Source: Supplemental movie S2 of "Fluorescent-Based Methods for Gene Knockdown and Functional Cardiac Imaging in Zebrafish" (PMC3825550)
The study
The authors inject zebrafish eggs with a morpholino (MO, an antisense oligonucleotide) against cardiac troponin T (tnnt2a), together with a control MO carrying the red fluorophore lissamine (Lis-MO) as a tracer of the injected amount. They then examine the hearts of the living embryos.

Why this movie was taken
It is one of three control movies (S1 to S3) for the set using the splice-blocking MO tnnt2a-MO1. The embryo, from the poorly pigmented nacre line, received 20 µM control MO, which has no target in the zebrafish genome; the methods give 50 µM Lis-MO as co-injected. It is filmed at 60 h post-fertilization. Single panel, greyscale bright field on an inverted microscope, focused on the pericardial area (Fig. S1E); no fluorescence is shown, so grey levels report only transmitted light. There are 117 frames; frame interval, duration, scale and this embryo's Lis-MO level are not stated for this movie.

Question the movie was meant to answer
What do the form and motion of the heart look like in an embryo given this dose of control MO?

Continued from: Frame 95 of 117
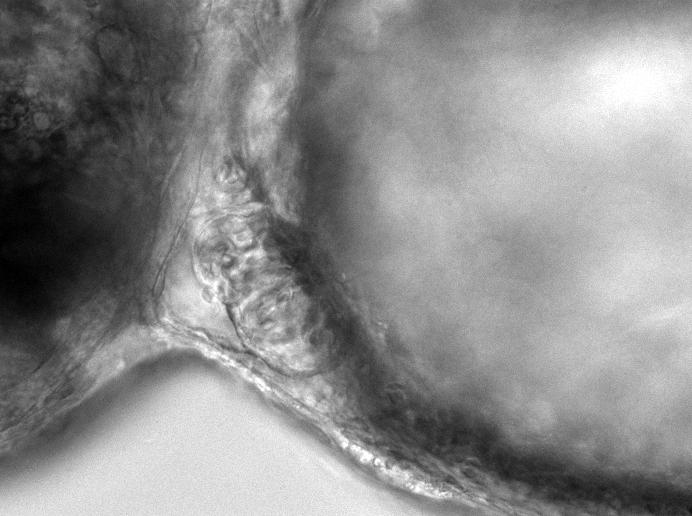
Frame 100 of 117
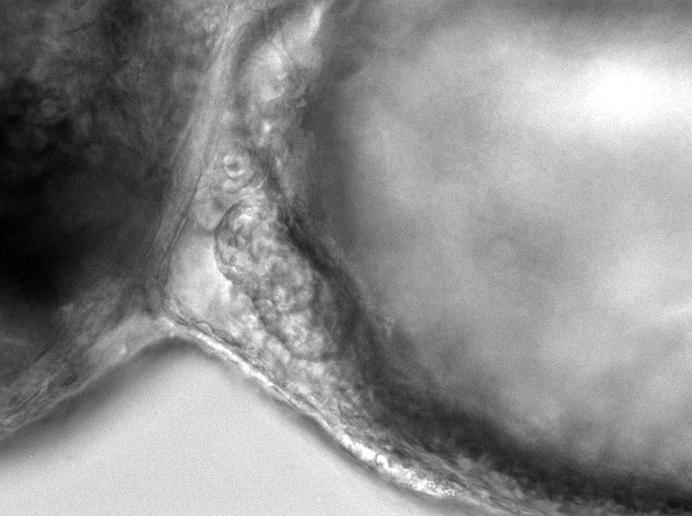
The heart reaches its fullest state near frame 97, then empties, with the belly-side part again contracting before the head-side lobe. At 97 streaked contents, probably blood cells, lie across the join between the lobes. By 98 the belly-side part has narrowed, though its tip is still long, while the head-side lobe stays round; by 100 the tip is retreating, the head-side lobe has shrunk and the pericardial pocket beside it has reopened. Calcium-triggered contraction therefore still appears to spread in sequence, first narrowing the belly-side part and then shortening it.

Fullness at 97 follows that at 72 and 84–85 by about 12.7 frames per beat, the same rhythm as before the body moved. Two lines of evidence thus agree that neither the movement nor any reflex it might evoke has changed the pacemaker's rate within this time.

The small bodies outside the notch flatten, then are lost by 98, so they may be wall cells deformed by the beat or simply out of focus. The body jitters less than before, but head-side tissue shifts again between 99 and 100, so the cobbled texture at 100 partly reflects a new section.

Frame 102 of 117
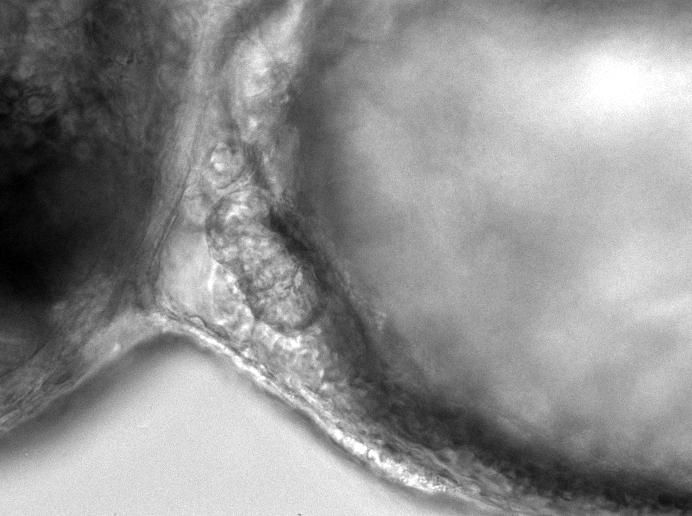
The heart draws in to a nearly compact state, at the phase of frames 76 and 89. The belly-side tip retreats to a blunt, dark-edged end by frame 101 and is shorter again at 102, so these cardiomyocytes are still shortened, with calcium holding troponin in its active state. Rounded bodies, probably blood cells, stand out at 101, then give way to finer mottling, perhaps partly from changing focus.

The ringed body looks broader as the heart empties. That would fit an outflow tract stretched by ejected blood, but it also broadened during filling at 83, so tilt remains as likely. Skin and heart shift headward again between 101 and 102, while the yolk farther back moves little, as in earlier probable muscle contractions.

The bright edge facing the pericardial pocket returns at 102, outside the heart's dark outline, with cell-like texture between the two. It has now appeared at the emptied phase both in still beats and in tilted ones, so it moves with the heartbeat. A blood-filled chamber or inflow lying out of focus would suit its swelling while the heart in focus contracts; neighbouring tissue uncovered by the emptied heart is the alternative.

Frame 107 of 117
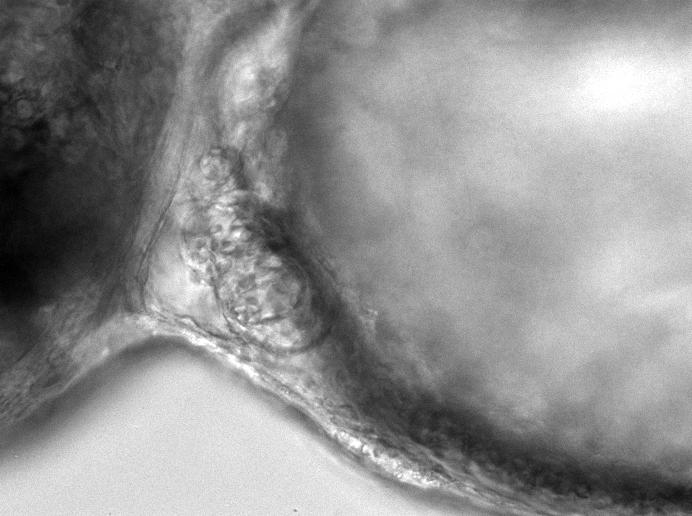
The heart completes its emptying and then refills quickly, again on the established rhythm. The belly-side part is smallest around frames 104–105, begins to lengthen at 106, and by 107 has a broad, thin-walled tip, a phase seen between frames 94 and 95. The cardiomyocytes have probably cleared enough calcium for troponin and tropomyosin to block myosin again, so the wall yields to incoming blood. Coarse bodies and streaks, probably blood cells, now fill it.

Sharp, angular creases cross the belly-side part at 103 and 104, before any lengthening, where the ring-like boundary lay when the heart was full. As the wall stretches by 107 a curved inner boundary is back. This repeats the change from ring to crease and back seen in the still beats, and favours an inner fold or passage squeezed shut by contraction over a front of entering blood.

Small rounded bodies outside the notch return at the same filling phase as before, favouring real structures there, though not saying which. The skin below the heart slides well headward between frames 102 and 106 and stays there, so the embryo is settling in a new posture; the beat continues undisturbed.

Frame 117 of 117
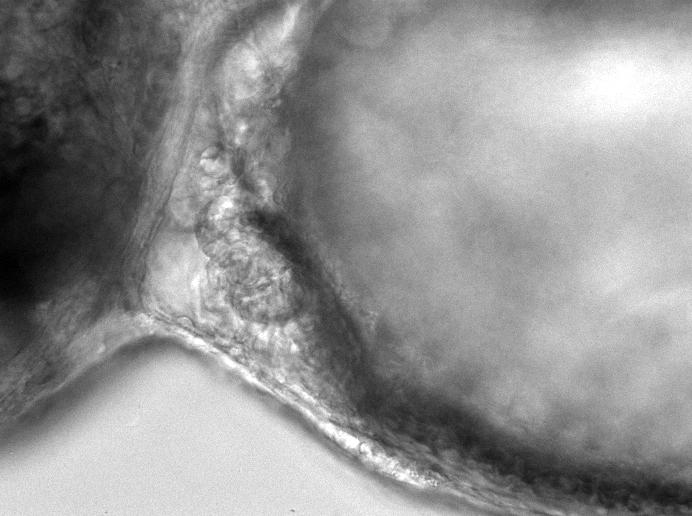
The heart completes one more beat, and with the body now almost still in its new posture, the sequence is clear again. The belly-side compartment is taut and longest near frames 109–110. By 112 it has narrowed while the head-side lobe stays round and thin-walled; by 114 that lobe has shrunk too, and the pericardial pocket beside it has widened. The heart stays compact through 117, probably the slow end of contraction before calcium is cleared, and the bright edge beside the pocket is back. Fullness from frame 9 to 109–110 spans eight beats, roughly 12.6 frames each, so the rate after the movement equals that before it.

The ring-like boundary inside the belly-side part is sharp at 109 and is reduced to a crease by 113–115. Small rounded bodies lie inside the swelling lobe's rim at 108 and 109, probably blood or endocardial cells, while at 108 another still sits outside the notch; these are probably two different populations.

In this embryo, dosed with control MO, the heart is compact, fills and contracts regularly and in order, and shows no gross oedema. Such motion requires working sarcomeres, but the movie cannot exclude subtle effects on rate or output.

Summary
The 60 h zebrafish heart lies between head and yolk. Pacemaker excitation normally crosses the atrium and then the ventricle; in each cardiomyocyte, calcium binding to troponin frees actin for myosin, and calcium clearance lets the wall relax. This embryo's heart beat throughout. The part in focus filled to a long, taut, two-lobed shape near frames 9, 21–22, 34, 46, 59, 72, 84–85, 97 and 109–110, about 12.7 frames per beat. Its belly-side lobe then narrowed a frame or two before the head-side lobe (frames 23, 36, 49, 61, 86, 98, 112), and both became compact, near 16, 28, 41, 54, 66, 79, 92, 104 and 117. A blurred, cell-textured region beside the pocket did the opposite, swelling as the heart in focus emptied and collapsing as it filled. This alternation fits a second chamber out of focus better than the short lag between the lobes fits two chambers, but slack pericardial tissue could also move this way. From frame 76 the front of the body moved: it rocked about every four frames until 91, probably by alternating muscle contractions, then shifted irregularly and settled in a new posture by about 106. The heartbeat kept its rate.

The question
The movie answers this partly. With this dose of control MO, the embryo has a compact heart that fills, contracts in order and relaxes, with the pericardial wall close around it and no gross oedema (frames 1 and 117). Frames 1–75 show the motion best, because the body is still; frames 59–72 cover one full beat. The companion controls S1 and S3 also beat regularly, whereas the heart in the high-dose tnnt2a-MO1 morphant of S6 shows no beat, so troponin-dependent contraction is working here. Chamber identity, heart rate, ejected volume, flow direction and valve action remain unresolved, frames 76–107 are confounded by tilt, and one embryo without an uninjected comparison cannot exclude mild effects.

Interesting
1. The heart rate was unchanged by body movement: the beat stayed near 12.7 frames before, during and after the rocking. This is expected if nerves do not yet control the pacemaker; in other work the zebrafish heart still lacks direct innervation at 3 days [PMC5815850], although stretch or circulating signals could act. I am confident of the timing. Touch-evoked movements filmed at known frame intervals would test for small changes.

2. A ring-like boundary inside the belly-side part when full (frames 58–59, 71–72, 83, 109) flattens to a crease when it contracts (65–66, 103–104) and reopens every beat. It is probably a real inner structure, perhaps the atrioventricular passage or an inner fold, though overlapping walls are possible. Light-sheet imaging of endothelial and myocardial reporters would decide, and would also identify the region that swells in opposition.

3. Small rounded bodies sit outside the notch during filling in many beats (frames 7, 57, 71, 95, 107). They could be the proepicardium, which in other embryos lies on the pericardial wall by the atrioventricular junction at this age [PMC4048602], or bulging wall cells. Confidence is low. Imaging a tcf21 reporter, synchronised to the beat, would identify them.

